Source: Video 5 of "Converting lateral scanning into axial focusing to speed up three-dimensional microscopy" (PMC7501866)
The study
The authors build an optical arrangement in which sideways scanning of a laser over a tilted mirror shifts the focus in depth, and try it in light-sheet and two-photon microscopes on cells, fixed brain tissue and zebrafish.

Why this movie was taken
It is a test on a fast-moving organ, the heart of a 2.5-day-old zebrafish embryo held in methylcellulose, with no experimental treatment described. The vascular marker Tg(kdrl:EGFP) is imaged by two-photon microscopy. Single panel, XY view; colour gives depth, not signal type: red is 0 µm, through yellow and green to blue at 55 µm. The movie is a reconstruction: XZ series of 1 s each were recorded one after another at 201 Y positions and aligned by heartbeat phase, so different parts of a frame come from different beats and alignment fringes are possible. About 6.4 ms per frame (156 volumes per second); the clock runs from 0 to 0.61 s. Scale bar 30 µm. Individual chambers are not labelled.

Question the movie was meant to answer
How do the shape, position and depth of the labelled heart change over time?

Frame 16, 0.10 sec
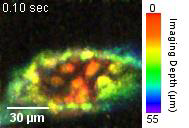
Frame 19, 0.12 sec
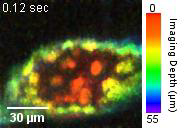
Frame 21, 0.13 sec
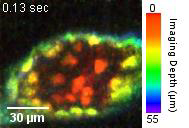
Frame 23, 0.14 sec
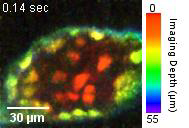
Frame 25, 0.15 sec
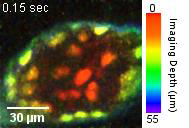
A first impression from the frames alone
The chamber does not retrace its shape: the same girth goes with two different forms. Seen: at a girth of roughly 45 µm in filling (0.12 s), the central roof is already near its shallowest, the closed-end roof is still deep and the rounded end reaches out of the field. At a similar girth in contraction (about 0.42 s), the central roof has sunk by roughly 10 µm, the closed-end roof is shallow and the rounded end lies inside the field. This corrects my earlier impression that contraction reverses filling. Inference: the loop could reflect pressure-driven filling against sequential muscle shortening, viscoelastic wall or cardiac jelly, or tilt by a neighbour. Girth alone would then be a poor proxy for volume.

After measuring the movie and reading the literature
Heart chamber swells and shrinks by different paths
In one beating fish-embryo heart, the chamber at the same width sits and tilts differently while swelling than while shrinking, beat after beat; the cause was not tested, but uneven timing of relaxation and contraction is already known in such hearts.

The question is whether this embryonic chamber, in shrinking, passes back through the positions and shapes it had in swelling. What cannot be answered comes first: the cause is untested, volume was not measurable because only one wall is in range, and there is one fish.

The observation itself holds. I tracked nine endocardial nuclei and compared moments of equal width. In shrinking, 9 of 9 nuclei lie further right and higher in the picture at 7 of 7 widths. Six of nine read deeper on the colour bar at all seven widths, while the left-hand nucleus L1 reads shallower at all seven. At 60 µm the central nuclei differ by 9-17 µm. The right end is shorter in shrinking at four of seven widths; at the other three it is out of the field in both phases.

The movie is stitched from different beats, but Supplementary Video 4, of the same heart without realignment, shows the same thing in 9 of 9 matched pairs. Against it, the left column of that video shows almost no depth difference (median 0.2 µm), so the effect belongs to the central and right wall. Colour overlap is not the main cause.

Most of the difference is not a change of form. At 60 µm, mismatch falls from 17.1 to 8.8 µm after removing shift and to 3.8 µm after also removing a 26-degree tilt; adjacent frames give 0.8 µm. 'Two different forms' is therefore too strong for the wall patch. A small change of form remains, and the outline differs, pear-like in swelling and oval in shrinking.

Why? Regional timing is my best inference, because 3-5 day ventricles contract most near the apex and relax most near the atrioventricular canal, with rotating motion vectors (PMC8284633). But I looked for a travelling order in the outline and found none, and rocking of the whole heart explains nearly as much. I put these at about 0.5 and 0.35. Viscoelastic or jelly effects cannot be judged.

The paper prints both states in Fig. 5j without comment. That figure's depth bar runs opposite to the movie's, so 'shallow' and 'deep' may be swapped.

Verdict: a real, repeatable motion in one heart, of a known kind, useful mainly as a caution for those who measure embryonic hearts from one diameter. Full-depth recordings of several fish, measured in a chamber-fixed frame, would separate rocking from change of form.

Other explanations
1. Rocking of the whole heart, or pull by the neighbouring chamber or attachments, with little true change of form: 0.35. For: shift plus tilt removes about 87-98% of squared nuclear difference. Against: residual 2.8-3.8 µm exceeds the 0.6-1.2 µm adjacent-frame level at 7 of 7 widths, and the in-plane residual does too; but colour-depth error and out-of-plane foreshortening could supply part of this.
2. Viscoelastic wall or cardiac jelly: 0.05. No measurement here bears on it.
3. Colour overlap of two walls: 0.04. Against: ring subtraction keeps the gap; in-plane shift needs no colour.
4. Phase-alignment artefact: 0.01. Against: Video 4 has no realignment and shows it in 9 of 9 pairs; loops exist within single columns (inferred to be single XZ series, from 201 slices over 100 µm and an image 101 µm wide).
5. Other or mixed: 0.05.
Depth sign: Fig. 5j labels blue 0 and red 55 µm, the movie red 0 and violet 55. The loop survives, but 'shallow' and 'sunk' may be swapped.

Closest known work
Nearest: PMC8284633 (opened): 3-5 dpf zebrafish ventricle; contraction prominent near the apex, relaxation near the atrioventricular canal, segment velocity vectors rotate over the cycle, rapid diastole and steady systole. Same: filling and emptying differ in spatial pattern. Left as new here: at 2.5 dpf, wall position and tilt compared at matched width, split into rigid and non-rigid parts, in one heart of unidentified chamber.
PMC2291041 (opened): 2-5 dpf ventricular wall, relaxation faster than contraction. Same speed asymmetry, one wall point, no shape.
PMC13312083 (opened): cardiomyocyte nuclei tracked at 4-6 dpf in a local frame to remove rotation, mentions torsion; no filling-emptying comparison in passages read.
PMC5679653 (opened): 4D ventricular motion for flow modelling; no matched-size shape comparison in passages read.
PMC9203006 (opened): flow modelling of trabeculae; same limit.
PMC3751826 (abstract only): peristaltic contraction used in a flow model.

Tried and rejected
Phase alignment: rejected (Video 4, 9 of 9 pairs). Colour overlap as main cause: rejected by ring subtraction and in-plane positions. Search for a swelling frame that matches a shrinking frame after rigid fitting: none better than 2.2 µm (3D) or 1.3 µm (2D), a check. Travelling wave from outline half-times: looked for, not found, so not claimed. Video 3 segmentation: failed on dim frames and the label, not used. First draft said the loop repeats 'at every pass' in Video 4: replaced by counts, and the left column does not show it. Not measurable: volume, height, length above 60 µm width (right end clipped in frames 11-63), chamber identity, the 'closed end' as an anatomical end, pressure, jelly.

